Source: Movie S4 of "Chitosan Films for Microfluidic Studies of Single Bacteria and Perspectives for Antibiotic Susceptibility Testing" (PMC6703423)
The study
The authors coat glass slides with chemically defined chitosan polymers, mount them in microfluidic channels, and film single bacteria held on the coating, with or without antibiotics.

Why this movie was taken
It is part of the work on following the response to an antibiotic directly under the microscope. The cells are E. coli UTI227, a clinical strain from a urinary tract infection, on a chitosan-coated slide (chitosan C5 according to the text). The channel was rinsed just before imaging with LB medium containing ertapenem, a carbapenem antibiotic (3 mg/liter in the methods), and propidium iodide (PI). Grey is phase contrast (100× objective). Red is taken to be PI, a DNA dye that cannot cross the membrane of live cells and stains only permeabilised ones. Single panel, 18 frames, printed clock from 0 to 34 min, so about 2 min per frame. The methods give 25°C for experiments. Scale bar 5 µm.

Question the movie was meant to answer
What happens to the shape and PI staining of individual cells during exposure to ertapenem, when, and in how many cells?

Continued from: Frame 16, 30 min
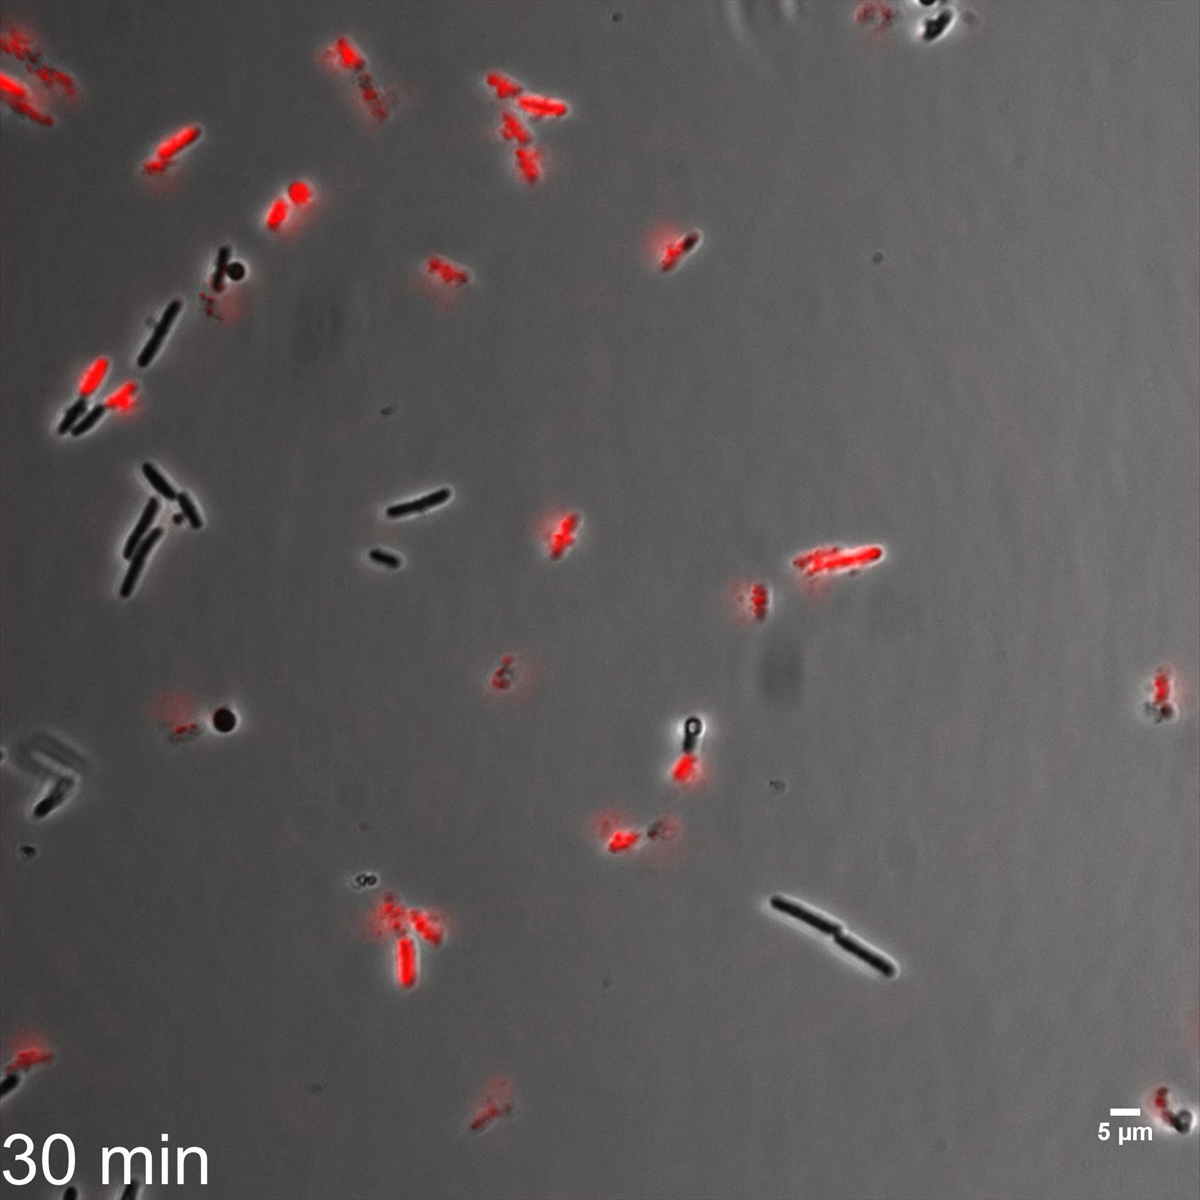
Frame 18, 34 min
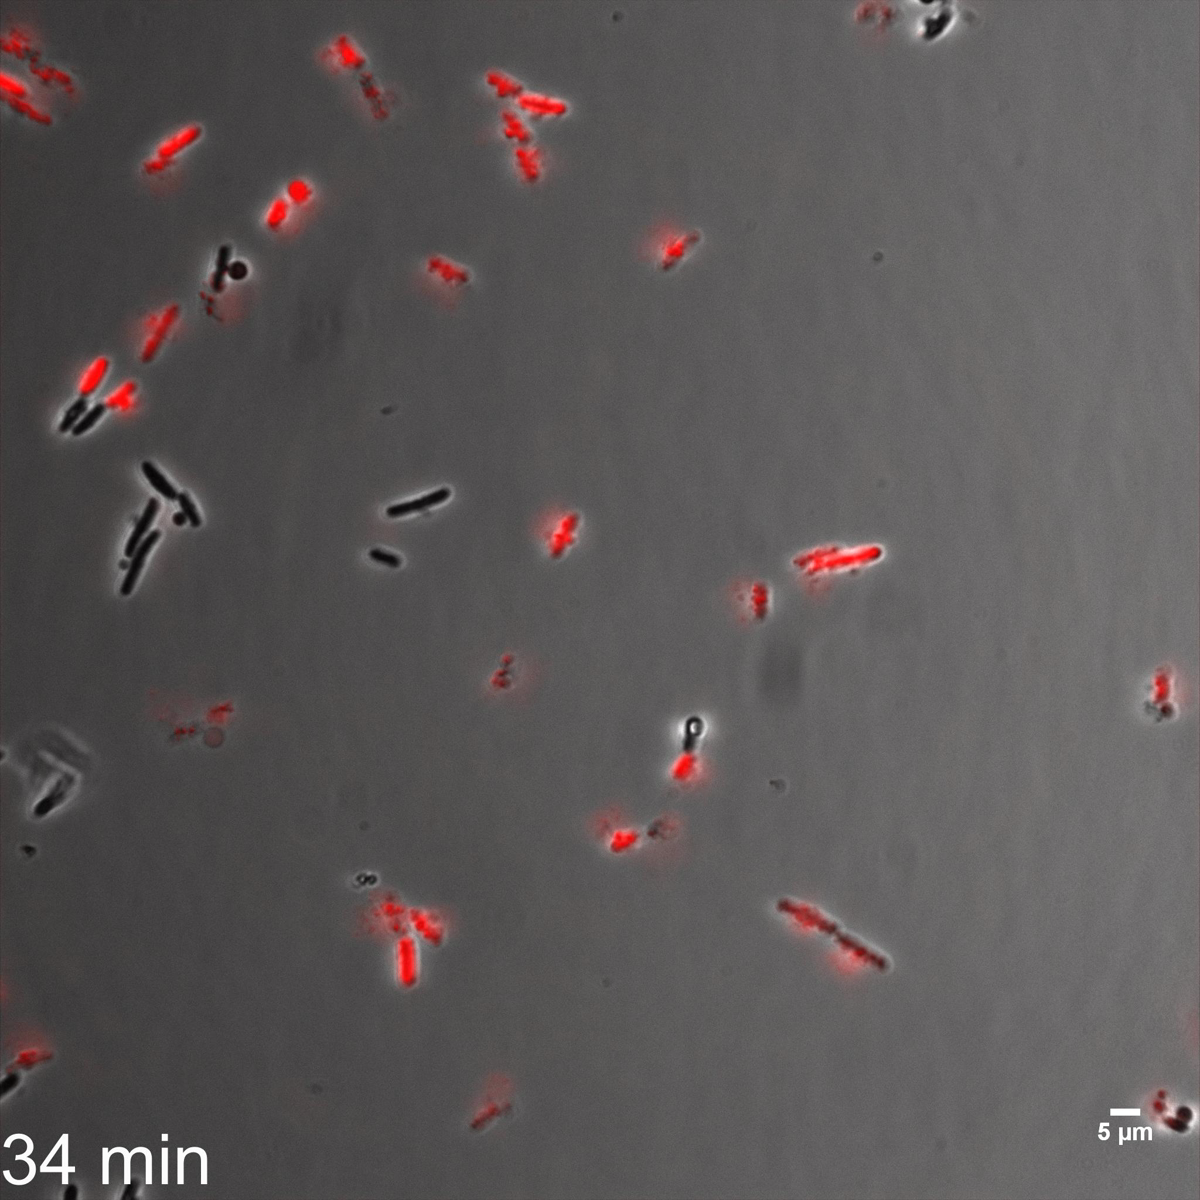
Ertapenem's killing reaches cells that had resisted for half an hour, with four more bodies turning PI-positive. The rod with the uncertain bulge at 30 min stains by 32, supporting a real wall breach. In the long sister pair, one sister has a PI-negative bulge by 32; by 34 both are stained, ragged and together about 7% shorter, with haze beside each. The shortening fits elastic walls relaxing as turgor is lost; in other work, drug-treated E. coli shrank about 7% when osmotic shock lowered turgor (PMC8372035). Their near-simultaneous failure could reflect a still-shared cytoplasm, or simply similar wall damage in same-age sisters.

The large spheroplast-like body also bursts by 34, leaving a pale ghost and stained debris about 12 min after it was clearly a bulge. The dark sphere beside another rod persists.

In the four-rod cluster, the older bulge enlarges as its rod thins, a second appears by 32, clearer by 34, and a faint third shows at 34. The pale-rimmed rod remains without clear PI, and a short rod that has barely lengthened all along still looks intact. Most cells are now permeabilised, but a minority still exclude PI; those already bulging are the likeliest to lyse next, while survival of the others cannot be judged from this endpoint.

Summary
E. coli withstands turgor only while its growing peptidoglycan mesh is crosslinked. Ertapenem, known to inhibit PBPs, probably lets wall cutting outrun crosslinking until pressure forces membrane through gaps. At 0 min the rods were smooth, dark and mostly paired or dividing, and no cell body was clearly PI-positive. Bulges appeared by 2 min, the early ones at or near midcell, and the first PI-positive cell was seen at 4 min. About ten bodies were stained by 12 min. After a pause at 14 min, failures continued at roughly seven to ten per 6 min until 30 min, then four more followed by 34. Meanwhile unlysed cells slowed: tracked rods and pairs lengthened about 1.4-2.2% per minute in the first 6 min and about 0.5-1.3% by 12-18 min, probably because side-wall synthesis was blocked. Later bulges also formed beside individual rods, so septa are not the only weak sites. Some rods emptied into dark spheres, some of which kept most PI out for minutes before bursting. Others leaked PI while still rod-shaped, then brightened or became ragged. Sisters often failed separately. At 34 min a minority remained unstained.

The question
Partly answered. Cells bulged, formed spheres, or stained without a visible bulge, and most stained cells became ragged, although some stayed rod-shaped (30 and 34 min). Staining was asynchronous from 4 to 34 min. About 40 of some 55 bodies were PI-positive at the end, but touching sisters and cells leaving the field make this approximate. Some cells bulged before PI entry, and others stained dimly before collapse. Two-minute sampling can miss short-lived bulges; in other work, bulges in cephalexin-treated E. coli lasted about 3 min on average (PMC8372035). This movie has no untreated control. In the paper's movie of untreated E. coli K-12 on the same chitosan, cells grow and divide for 120 min without visible bulging, but that is another strain, so deaths here cannot all be attributed to ertapenem, and PI exclusion does not prove survival.

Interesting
1. The long sister pair grew by roughly half before staining at 34 min, and a single rod about a third longer stayed unstained despite a small protrusion and an abrupt 6% shortening at 22 min. A short rod that barely grew also stayed unstained. Low growth may protect, but growth alone does not predict early lysis; wall repair or drug entry may differ. Moderately sure. Test: correlate elongation rate and cell-cycle stage with lysis time in many cells, using fluorescent wall precursors.

2. Spheres ended differently: one left a pale ghost by 34 min, whereas a rod that stained first and then rounded up was brightly PI-positive yet still compact at 30 and 34. Unstained spheres gained a faint PI tint before bursting, so their barrier probably leaked slowly. Fairly sure of the shapes, less of the cause. Test: faster imaging with inner-membrane, outer-membrane and DNA labels.

3. Several cells changed without clear PI: one sister of a bent pair from 20 min, a rod pale and rimmed at one end from 26, and one of two inner rods of the V-shaped cluster from about 30, beside stained neighbours. They may have displaced cytoplasm, or bulges pointing toward the viewer. Uncertain. Test: wash out ertapenem and score regrowth alongside membrane potential.

